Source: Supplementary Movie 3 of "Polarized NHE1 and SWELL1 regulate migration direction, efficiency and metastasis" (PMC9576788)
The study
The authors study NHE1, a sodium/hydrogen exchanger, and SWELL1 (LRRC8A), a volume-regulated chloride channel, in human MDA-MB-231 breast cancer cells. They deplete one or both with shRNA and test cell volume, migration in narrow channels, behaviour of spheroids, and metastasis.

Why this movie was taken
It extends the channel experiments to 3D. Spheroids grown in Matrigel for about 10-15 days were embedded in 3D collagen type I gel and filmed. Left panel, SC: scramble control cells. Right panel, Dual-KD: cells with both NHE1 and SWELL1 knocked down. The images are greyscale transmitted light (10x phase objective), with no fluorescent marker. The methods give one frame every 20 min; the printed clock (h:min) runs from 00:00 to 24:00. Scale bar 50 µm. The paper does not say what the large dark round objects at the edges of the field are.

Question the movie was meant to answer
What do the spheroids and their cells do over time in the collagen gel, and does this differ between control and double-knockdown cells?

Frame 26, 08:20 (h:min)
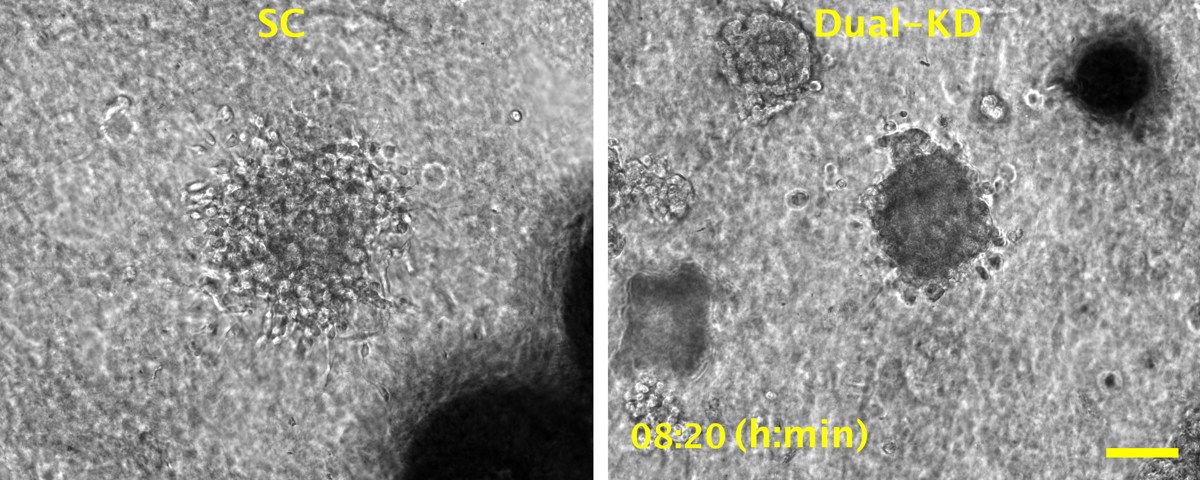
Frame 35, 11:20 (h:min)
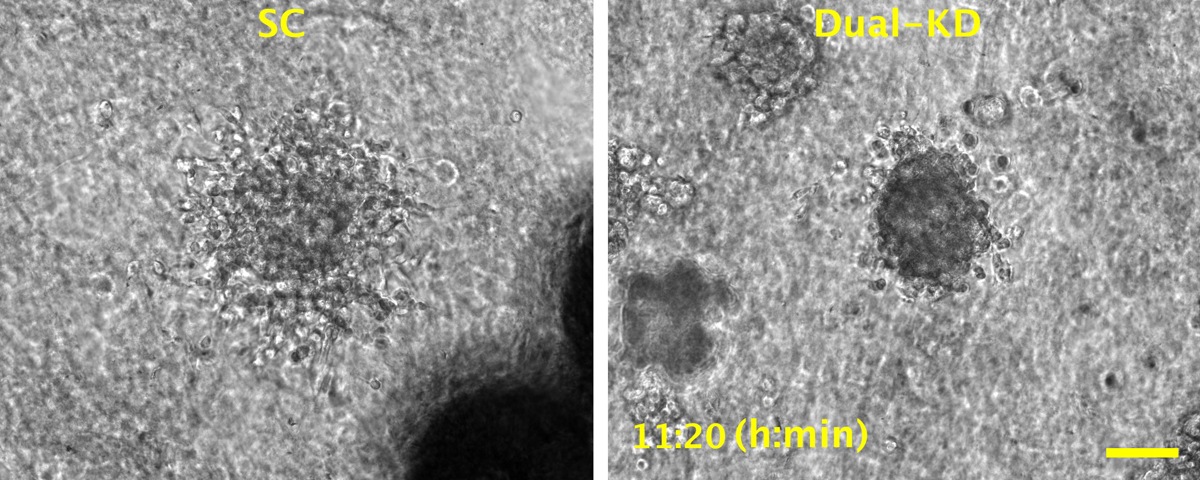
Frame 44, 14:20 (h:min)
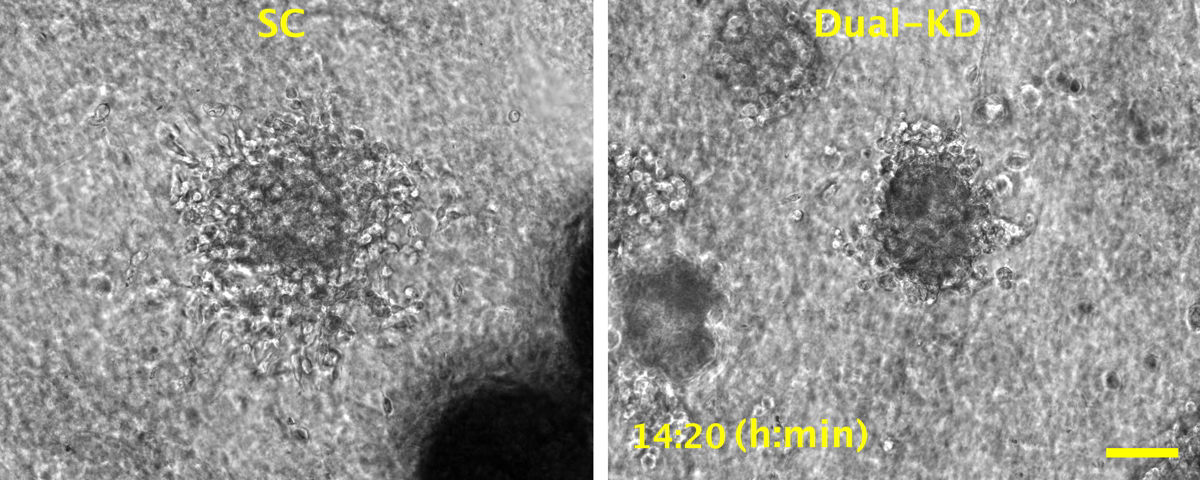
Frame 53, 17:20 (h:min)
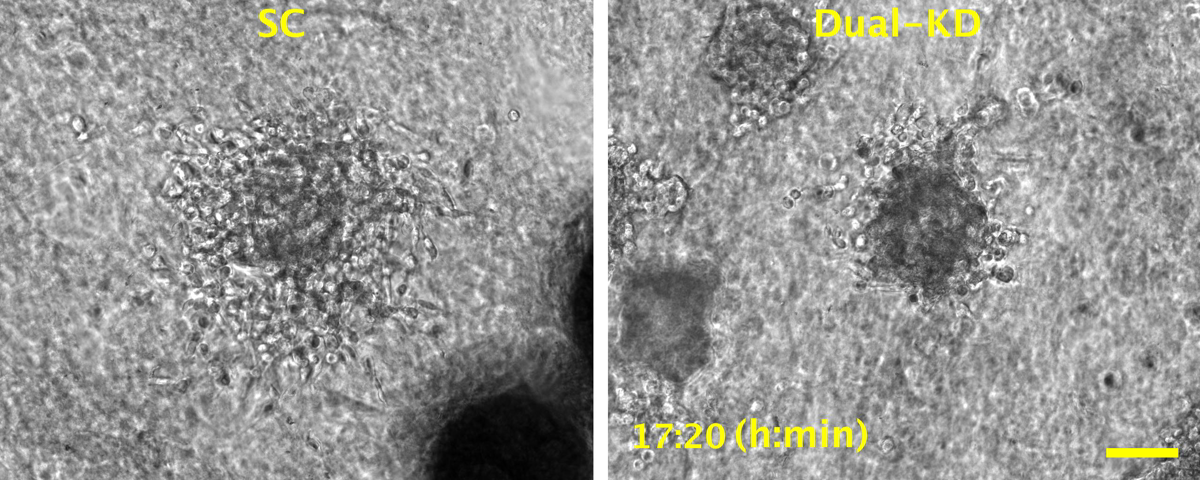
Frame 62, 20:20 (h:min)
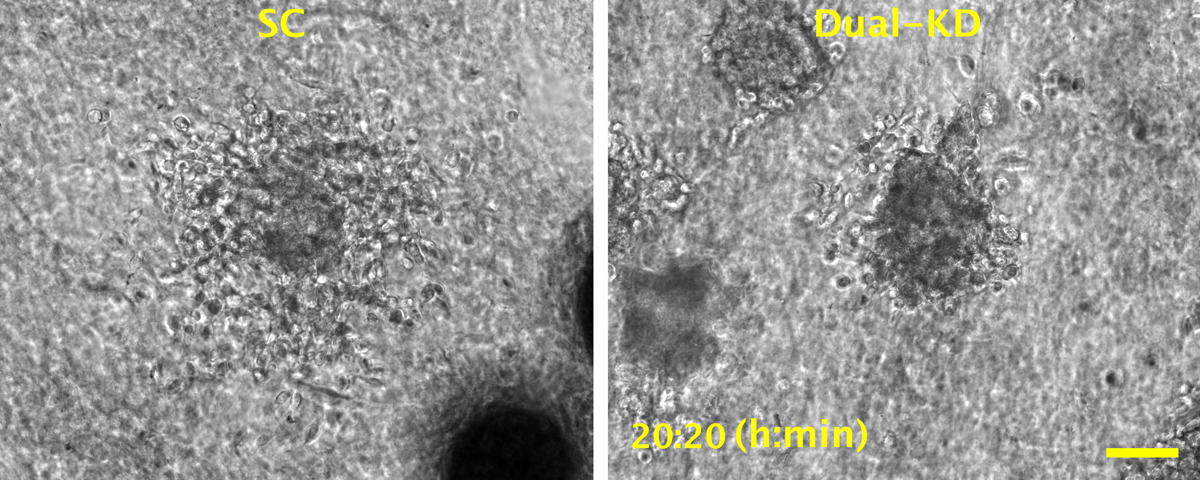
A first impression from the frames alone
A free knockdown cell appears to walk a loop: motile, but with almost no net displacement. What looks like one small cell lies up and left of the bright cluster at 08:00-08:40, touches the cluster near 11:20, backs away by 13:00-14:20, travels upward beside a faint straight streak until about 16:20-18:20, then turns back and by 21:40-23:00 is close to where it began, elongated at times. By eye the path is very roughly 90 µm and the net displacement about 10 µm. The notes report one escaping knockdown cell and many parked ones. This would be a third behaviour, sustained movement without persistence, and would point to steering or polarity maintenance instead of propulsion. NHE1 is known from other work to help set front polarity, so reduced persistence is plausible. Identity across 40 min gaps in the sheet is inferred.

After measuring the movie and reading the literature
Looping knockdown cell: an ordinary wander, cells confused
The cell that seemed to walk a loop among the double-knockdown cells was probably two cells read as one, and what is left, one cell going out and partly back, is matched by a control cell in the same movie.

First, what could not be tested: whether the knockdown causes poor steering. That needs many tracked free cells in all conditions; here there is one ambiguous knockdown track and one control cell tracked throughout.

The first reader saw one knockdown cell circle beside a small cluster. Free cells do move there, but reading every 20-min frame changes the story. A first cell leaves the spheroid top around frames 15-18, climbs until frame 27, returns by frame 31, and appears to merge with the cluster. Two other bodies have come up from the spheroid by then. The body touching the cluster at 11:20 is better linked to these: 6.3 and 3.7 µm for swapped identities, 10.3 and 16.2 µm otherwise. At frame 38 it becomes two; one climbs along the streak, and the lower one retreats to the spheroid.

I had suspected another swap at frames 58-59, where the position jumps 14 µm during a focus shift. Occupancy argues against that: the streak site empties exactly when the left site fills, compared with focus-matched empty frames. So the later out-and-back walk is probably one cell: frames 38-70, path 90 µm, net 22 µm, ratio 0.24. Only the closing of the larger loop depends on joining two cells. One cell throughout is less likely but not excluded; forced, it gives path 137 µm, net 13 µm, ratio 0.09.

The control panel contains a solitary scramble cell visible in frames 2-73. Over frames 25-70 it covers 104 µm, net 23 µm, maximum 39 µm. In same-length windows as the knockdown cell's frames 32-70, its ratio has median 0.28 (0.08-0.49), against 0.25. This is one cell, and more confined than the paper's control average, so it shows that low-persistence motion occurs without knockdown, not how frequently.

Against my reading: the forced knockdown track has a lower ratio than the control over the same frames (0.09 against 0.23) and a larger 6 h MSD. Automatic tracking failed on the known case and is discarded.

The source plots speed, MSD and tracks for this assay (Fig. 1i-k), without persistence; Supplementary Fig. 4 adds none. Unmodified MDA-MB-231 cells are already known to backtrack in collagen (PMC6853323).

Verdict: real motion, probable identity swap, ordinary behaviour. The steering interpretation is not supported.

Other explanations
1. One KD cell made the whole loop (about 20%). For: most steps short; f58-59 favours one cell. Against: f31-32 costs and the merge with the cluster. Even so it would not implicate the knockdown: n=1 and a control cell nearly matches.

2. Loss of steering or persistence caused by NHE1/SWELL1 depletion (about 4%). For: nhe1-null Dictyostelium lose directedness (PMC12143694); dual-KD MSD in Fig. 1j is low and flattens. Against: SC cell comparable; rough reading of Fig. 1i,j gives 6 h at 3.6 µm/h = 22 µm against root-MSD about 25 µm in dual-KD, and about 69 against 74 µm in SC, so reduced speed may suffice (velocity definition not given). Missing tests: many tracked free cells per condition, single-KD movies, rescue; none can be run on these files.

3. Guidance or trapping by the streak, cluster or pores. Compatible with the best explanation: the cell climbs to and halts on the streak. Fibres not imaged; untested.

4. Division or a separating doublet at f32-38. Plausible, unresolved.

5. Stage drift or repeated frames: rejected.

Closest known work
PMC6853323 (opened) is nearest: unmodified MDA-MB-231 in collagen gels, every 20 min for 15 h, tend to backtrack (180° turns) and most are subdiffusive. Same: line, matrix, interval, motion with little net gain. Differs: no knockdown; true 3D tracking of many cells. Nothing is left as new beyond one ambiguous KD track.

PMC9576788 (source, opened): population speed, MSD and tracks for this assay; no loop or persistence.

PMC12143694 (opened): nhe1-null Dictyostelium are slower and less directed in an electric field and folate gradient. Differs: amoebae, imposed cue.

PMC9395190 (abstract only): 3D migration driven by oscillating force dipoles; background only.

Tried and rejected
Second identity break at f58-59: proposed, tested, not supported. Drift and repeats: residual 2.5 µm or less, no duplicated frames.

Automatic following of other free cells was unreliable and is not used as evidence: in the SC cell, the positive case, it held too far up (net 3 µm by f70, against 23 µm over f25-70 by hand), and the KD ring-cell follower hopped to a neighbour. By eye an SC cell near (130,265) and a KD cell near (1010,160) stretch and retract in place; both conditions have low-displacement cells, not counted further.

MSD at 6 h: forced KD 620 µm², SC cell 162 µm². This contradicts a less motile-in-space KD cell but includes the swap. This SC cell is far below the paper's SC mean (about 5,500 µm²), so it is an atypically confined control: it shows that control cells CAN do this, not how often. Searches for NHE1/LRRC8A persistence found no direct 3D match.

